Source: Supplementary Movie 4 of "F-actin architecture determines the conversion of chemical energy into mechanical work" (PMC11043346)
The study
The authors seal purified actin and skeletal muscle myosin II inside water-in-oil droplets lined with a lipid monolayer, with no cells present. They image the network while measuring ATP use with an enzyme-coupled assay, and test how the way actin filaments are organised affects both.

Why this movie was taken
It is a control on the amount of ATP supplied, comparing the standard 5 mM ATP with 1 mM ATP. Actin is 6 µM and myosin 50 nM; no crosslinker or nucleator is listed. Left column: 5 mM ATP; right column: 1 mM ATP. Top row: actin (red) and myosin (green; overlap looks yellow). Bottom row: NADH fluorescence (white) for the same condition; in this assay NADH is oxidised one-for-one as ADP is recycled to ATP, so loss of signal reports ATP consumed. Polymerisation is started by warming from ice to 25 °C. Printed clock 0 to 20 min, 21 frames, about 1 min apart. Scale bar 10 µm.

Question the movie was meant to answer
How do the actin and myosin distribution and the NADH signal change over time, and do they differ between the two ATP concentrations?

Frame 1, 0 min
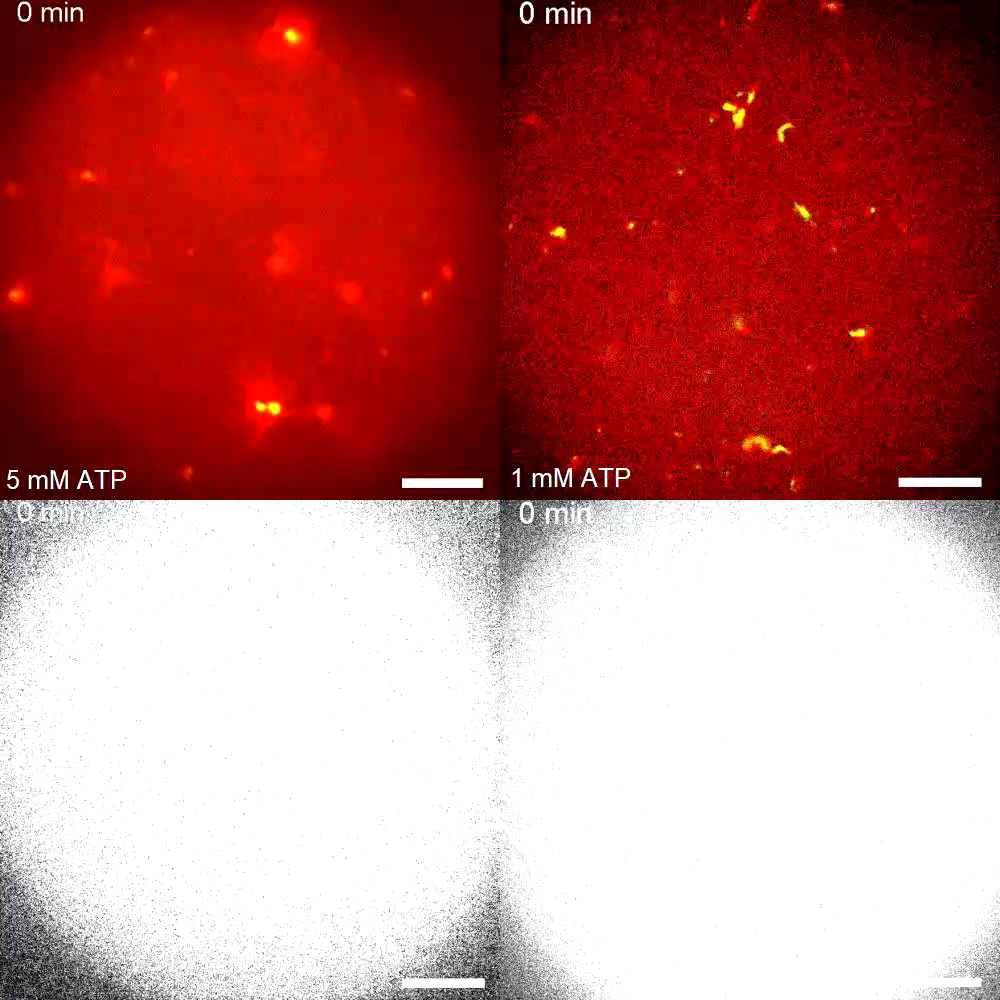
This is a cell-free contractile system: purified actin and skeletal muscle myosin II sealed in a lipid-lined droplet. On warming, actin polymerises, while myosin II assembles into bipolar filaments whose heads bind actin, hydrolyse ATP and pull. ATP also releases heads from actin, so it is both fuel and the brake on rigor binding. The enzymes recycle ADP to ATP at the cost of one NADH each, keeping ATP topped up while their substrates last. Skeletal myosin's ATPase is typically half-saturated at micromolar ATP, so 1 mM should support nearly full turnover. Sliding can need more: it was half-maximal near 0.3 mM in one skeletal myosin motility assay (PMC4995457). The control tests whether organisation or consumption differs from 5 mM.

At the start, most actin is spread through both droplets without resolvable bundles, consistent with monomers or short, fine filaments. Myosin is already gathered in sparse, actin-rich foci: compact spots with hazy actin around them at 5 mM, and short, sometimes curved pieces a few micrometres long at 1 mM. These pieces are longer than a typical single synthetic myosin filament, so they are probably clusters on small actin bundles, perhaps formed before imaging. Focus and contrast differ between the droplets, so the shape difference cannot yet be credited to ATP. NADH is abundant in both, but its display is saturated, so early consumption could go unseen.

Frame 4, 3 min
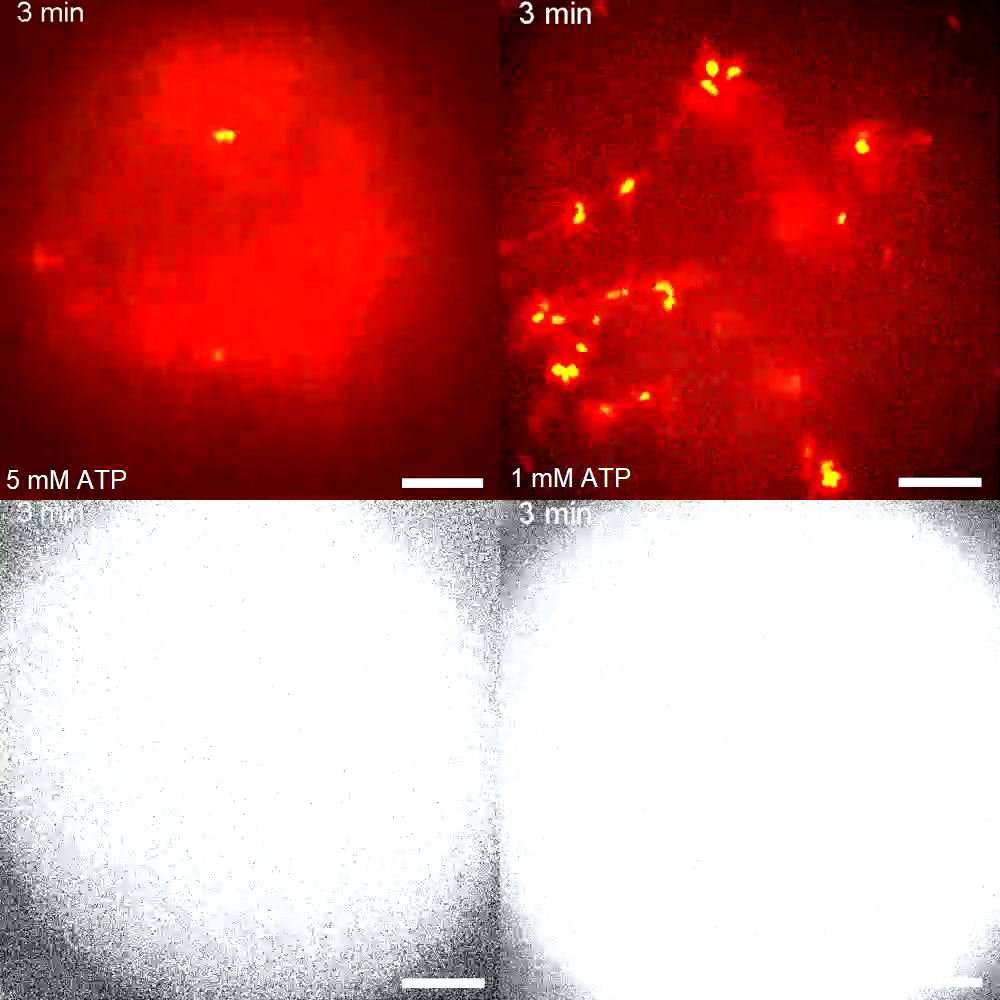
Myosin is now reorganising actin in both droplets, presumably because polymerisation has made filaments long enough for it to link and pull. At 5 mM ATP, actin that nearly filled the droplet gathers into patches by 1 min, then a dense, uneven zone with myosin foci mainly along its margin at 2 min. By 3 min it forms a cloud roughly 40 µm across with depleted surroundings, consistent with contraction of a connected network. Few foci remain visible, but the cloud is blurred, so others may lie out of focus.

At 1 mM ATP, myosin foci multiply and rearrange during the first two minutes, with actin haze around them and faint strands joining some. Between 2 and 3 min nearly all the foci that can be followed draw inward together, most by 1 to 2.5 µm, and their spacing shrinks by about 7%. Foci tens of micrometres apart share this motion, so actin probably already links them into one contracting network. The two droplets lie at different focus, so differences in appearance cannot be pinned on ATP.

NADH still saturates most of both displays. The slight retreat of its bright area at 5 mM may be early consumption, but is too small to compare rates.

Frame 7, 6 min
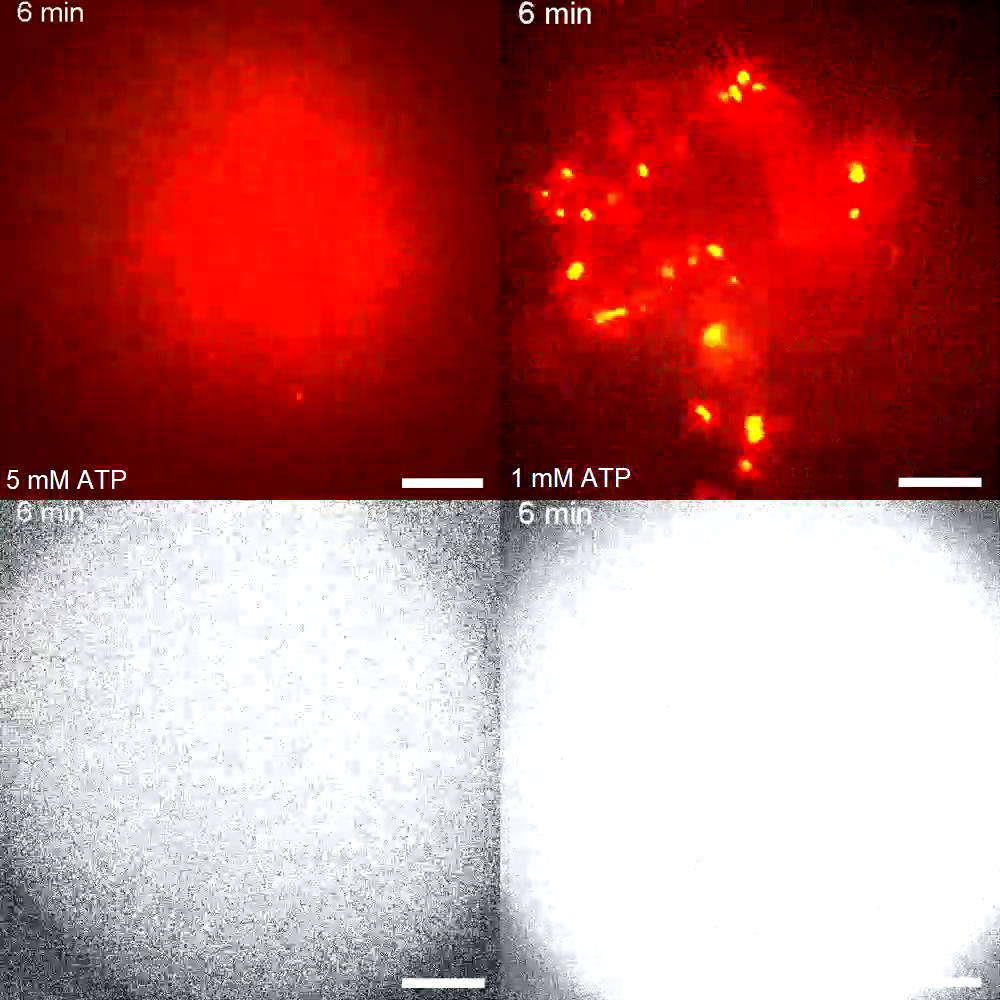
Myosin keeps pulling both networks inward. At 5 mM ATP the actin cloud compacts steadily from about 40 to 35 µm across and becomes rounder, while its few visible myosin foci fade or leave the focal plane. One side of the cloud draws in by about 5 µm while the opposite side barely moves, so contraction there is lopsided, perhaps because one side is held.

At 1 mM, the foci keep converging, by about 6 to 9% of their spacing each minute, while the whole pattern turns slowly in one sense. Between 5 and 6 min they move about twice as far as before: the pattern turns by roughly 6° as well as shrinking, actin haze thickens around the foci, and the lower-left periphery empties. Joint turning and shrinking support clusters mechanically linked through actin. The turn could come from uneven pulling or from an attachment giving way, and flow remains possible. A large myosin cluster also appears low in the network at 6 min, with a hazy halo, as if rising into focus rather than forming on the spot.

NADH falls clearly at 5 mM, consistent with ATP turnover. A protein-free droplet in the same study still has a saturated centre at this time, so bleaching probably adds little. NADH diffuses across a droplet in seconds, so its uneven dimming probably reflects optics rather than local consumption. At 1 mM it remains saturated, so rates cannot be compared.

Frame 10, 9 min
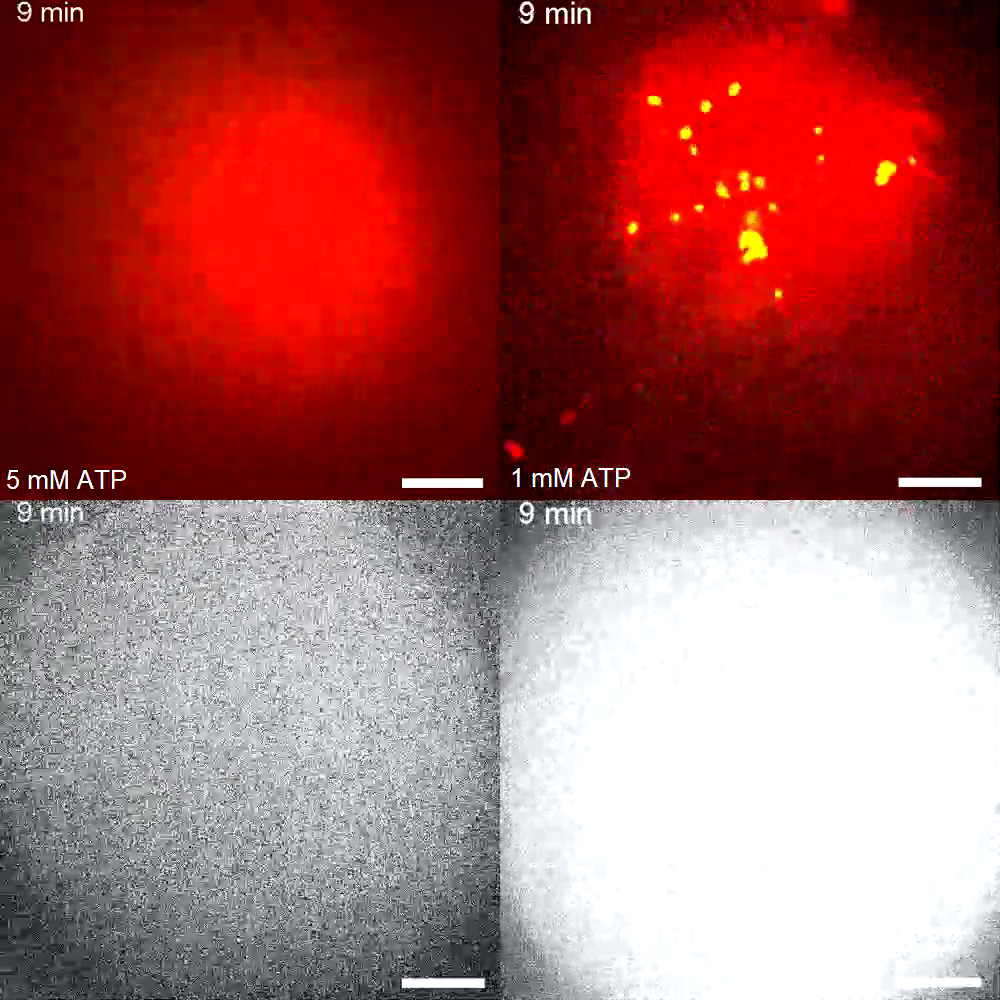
Myosin is now condensing the 1 mM ATP network into one actin-dense body, and that body has begun to travel as a whole toward one side of the droplet, its centre shifting by nearly 10 µm. The large myosin cluster sharpens by 7 min and is carried about 12 µm up into the dense actin, while the trio of foci that marked the opposite margin drops out of focus. Gain on one side and loss on the other suggest the network is tilting or rolling, so the cluster probably rose into view rather than formed by fusion. A lower cluster carries short radiating actin strands, like a small aster, before the lower clusters draw upward and largely disappear as separate foci. The arc of foci beside the large cluster roughly keeps its pattern as it shifts, as expected if actin holds them together. The network shrinks from about 50 to just under 40 µm in its longest dimension, leaving small actin fragments outside that may have torn loose.

At 5 mM ATP, the actin cloud compacts only slightly, so most contraction there came earlier. NADH keeps falling, indicating continued ATP turnover. At 1 mM, the saturated NADH area begins to retreat at its edges, perhaps the first visible consumption, though optics or droplet drift could contribute and rates remain incomparable.

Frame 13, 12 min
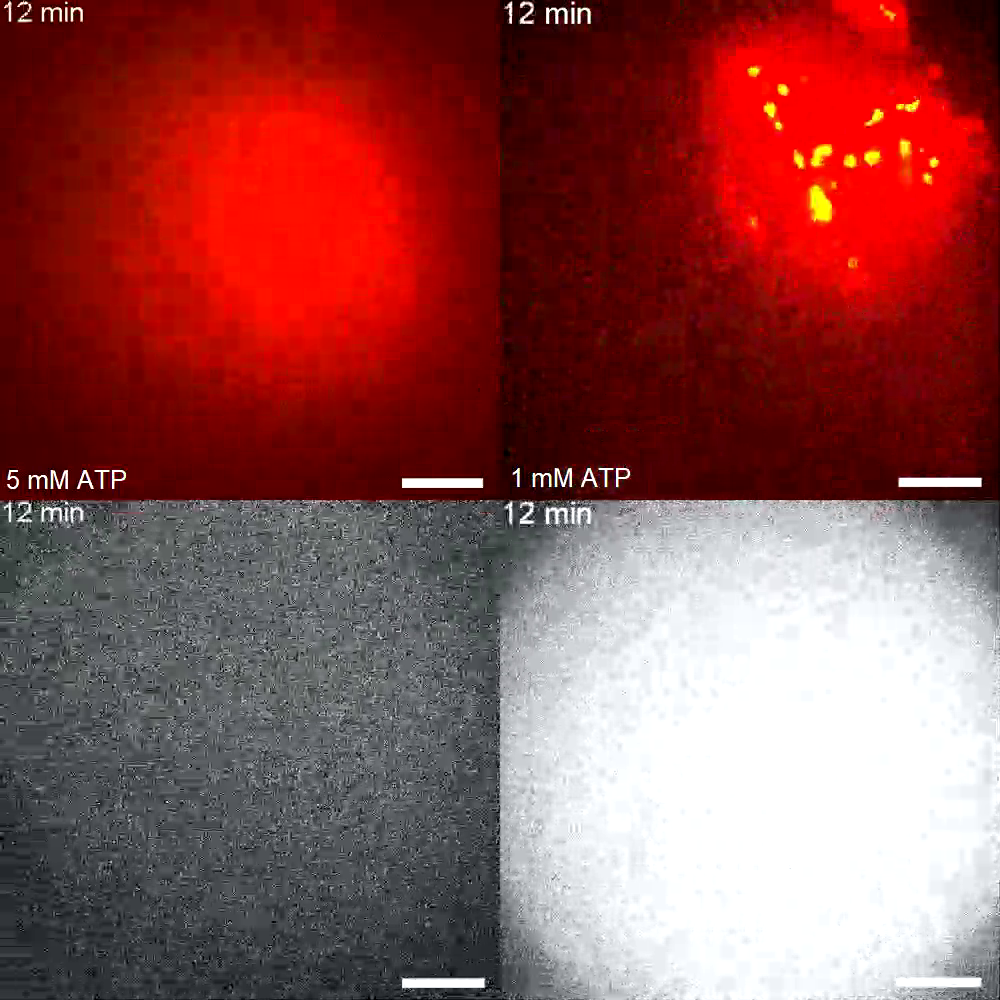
Myosin keeps shortening the 1 mM ATP network while the whole actin body continues toward one side of the droplet. The trailing left edge advances roughly 11 µm, but the leading edge only about 6, and the large myosin cluster is carried about 9 µm, so contraction and translation are combined. Myosin foci in the left-hand arc close in on the large cluster while roughly keeping their order, supporting the actin-linked network reading. More foci appear on the leading side, and an actin mass with its own myosin pushes further into view there; it may be joining the network and pulling on it. In droplets of frog egg extract, transient attachment to the boundary draws contracting networks to one side over roughly ten minutes (PMC7173961). Something similar may act here, though drift or rotation remains possible.

At 5 mM, the actin cloud barely changes, yet NADH falls to a dim signal. A protein-free droplet in the same study keeps a saturated centre, so bleaching alone cannot explain this. Myosin can therefore probably keep spending ATP with little net shortening, as when heads cycle against a resisting or already compacted network.

At 1 mM, the saturated NADH area now shrinks from several sides, making consumption likelier than drift alone. The clipped centre still prevents rate comparison.

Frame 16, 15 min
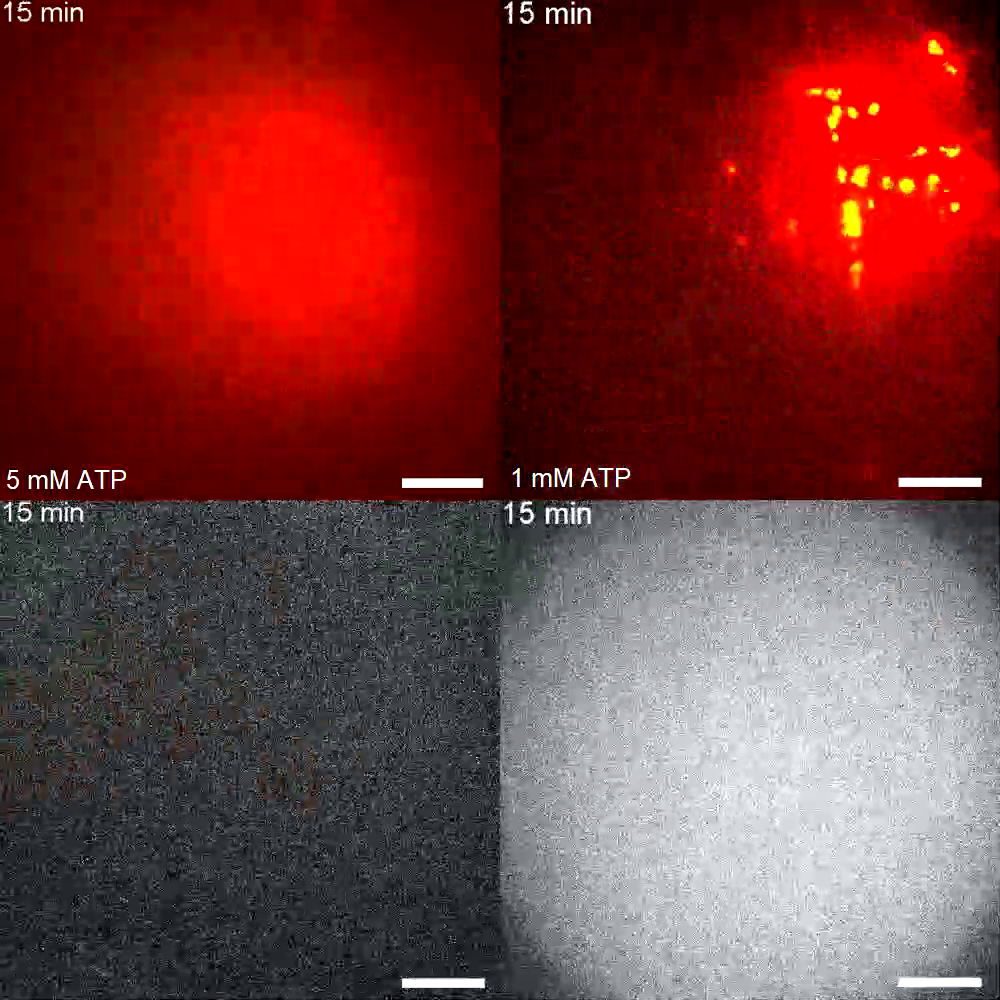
Myosin at 1 mM ATP is still shortening the network, with no sign of a rigor-like freeze. The actin body moves on by about 6 µm, turns by some 14° and shrinks by about a tenth. The turn explains why the upper arc of foci travels 7 to 9 µm while the large cluster travels about 4. The central row closes from 8.6 to 8.0 µm, so the interior is still compacting rather than being carried along rigidly. The actin mass on the leading side now merges with the body, and its myosin foci are pulled nearly 3 µm closer to the large cluster, strengthening the idea that it joined the network. By now the leading actin has reached the edge of view, beyond which the droplet boundary lies only a few micrometres away, so a pull toward an attachment there is plausible. A few actin specks lie behind the trailing edge, probably shed or left behind.

NADH there finally drops below saturation, dimming throughout the droplet by 14 min and further by 15, which strengthens the case for consumption. Its delay relative to 5 mM could still reflect different starting brightness or droplet geometry.

At 5 mM, the actin cloud holds steady and NADH reaches a dim floor by about 14 min. NADH is probably nearly exhausted, so the plateau need not mean myosin has stopped; the assay may simply have lost its reporter.

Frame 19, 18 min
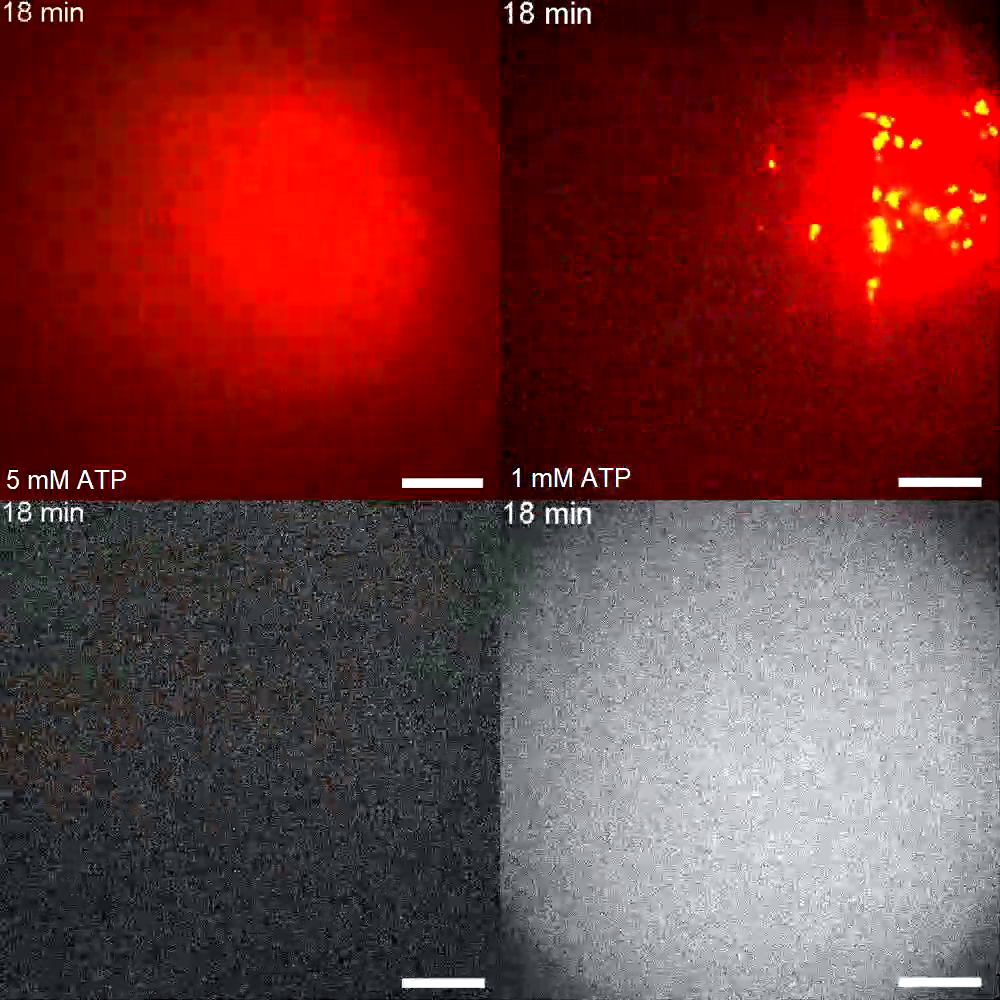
Myosin at 1 mM ATP is still contracting the network, not just moving with it. The foci of the newly joined actin mass, on the upper leading side, travel about 9 µm while the large central cluster moves about 4, closing the gap between them by roughly 3 µm. The whole pattern turns by another 13° or so, which accounts for much of the difference in travel. The central row shortens again, from 8.0 to 7.1 µm, and the upper arc also draws nearer the large cluster, so compaction is spread through the network rather than confined to its outer part. The central cluster slows from nearly 2 to about 1 µm per minute. Resistance may be building, perhaps partly because the leading side is nearing the droplet boundary. The droplet's NADH-filled outline shows no matching shift, making whole-droplet drift a weaker explanation. A trailing actin speck advances about 5 µm toward the network, so it may be tethered by unresolved actin rather than shed, or swept by flow.

NADH at 1 mM flickers with little net loss. Its apparent rebound at 17 min is probably optical, because this assay consumes NADH one way. At 5 mM, cloud and NADH barely change.

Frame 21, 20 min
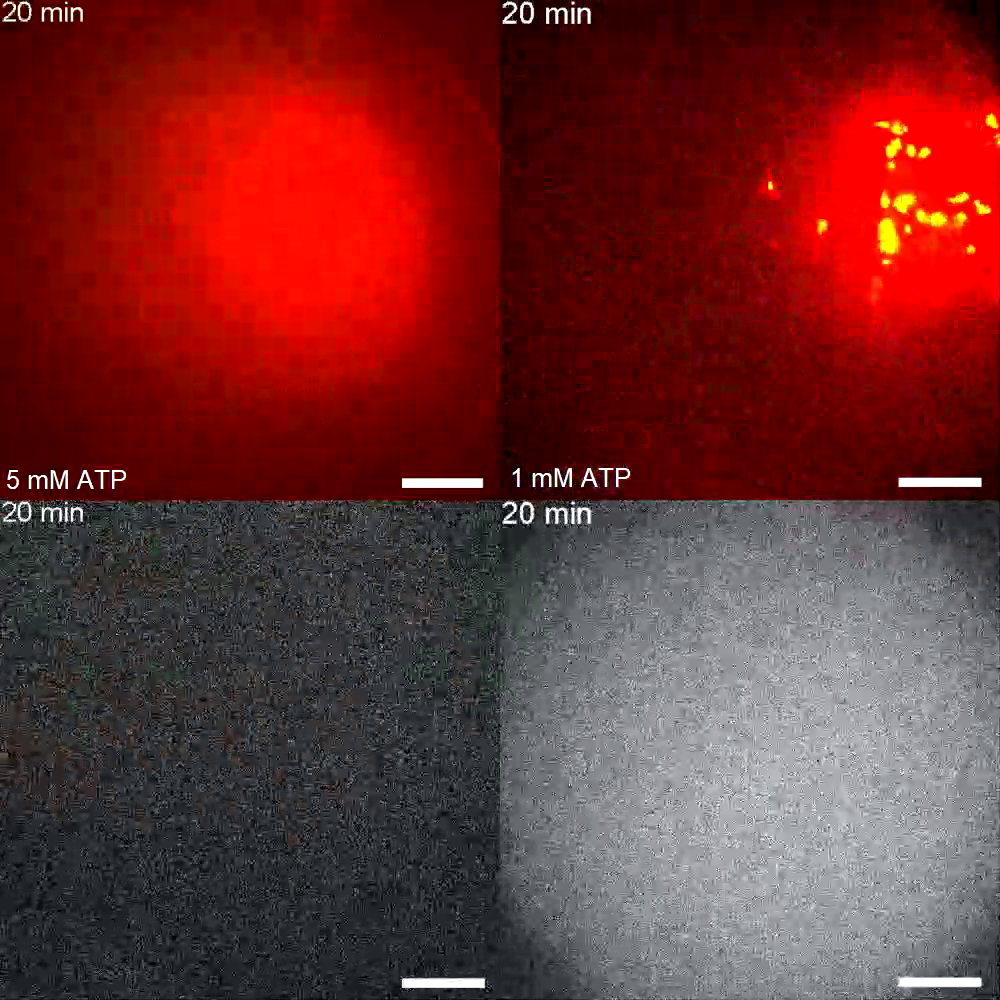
Myosin is still shortening the 1 mM ATP network, but the network's travel is dying out. The large central cluster creeps only about 1 µm in two minutes, half its earlier speed or less, and rotation slows too. Meanwhile the foci keep closing on one another: the central row shortens from 7.1 to 6.5 µm and the upper foci come almost another micrometre nearer the large cluster. Shrinkage of roughly 2% per minute is slower than earlier but has not stopped. The leading part is out of view close to the droplet boundary, so the body may be running out of room to move while it compacts against growing resistance. Because NADH remains there, the enzymes can probably still recycle ADP, so fuel is unlikely to be the limit. The trailing actin speck moves about 3 µm, mostly alongside the network rather than toward it, so my tethering suggestion now looks weaker than flow or drift.

NADH at 1 mM resumes its decline by 19 min and dims further by 20. Myosin-blocked and actin-only droplets in the same study also dim by this time, though less, so probably only part of this late loss is myosin turnover. At 5 mM, neither the actin cloud nor the exhausted-looking NADH changes.

Both ATP levels therefore support contraction and NADH loss. Differences in myosin pattern and timing remain unexplained, given one droplet each and clipped NADH displays.

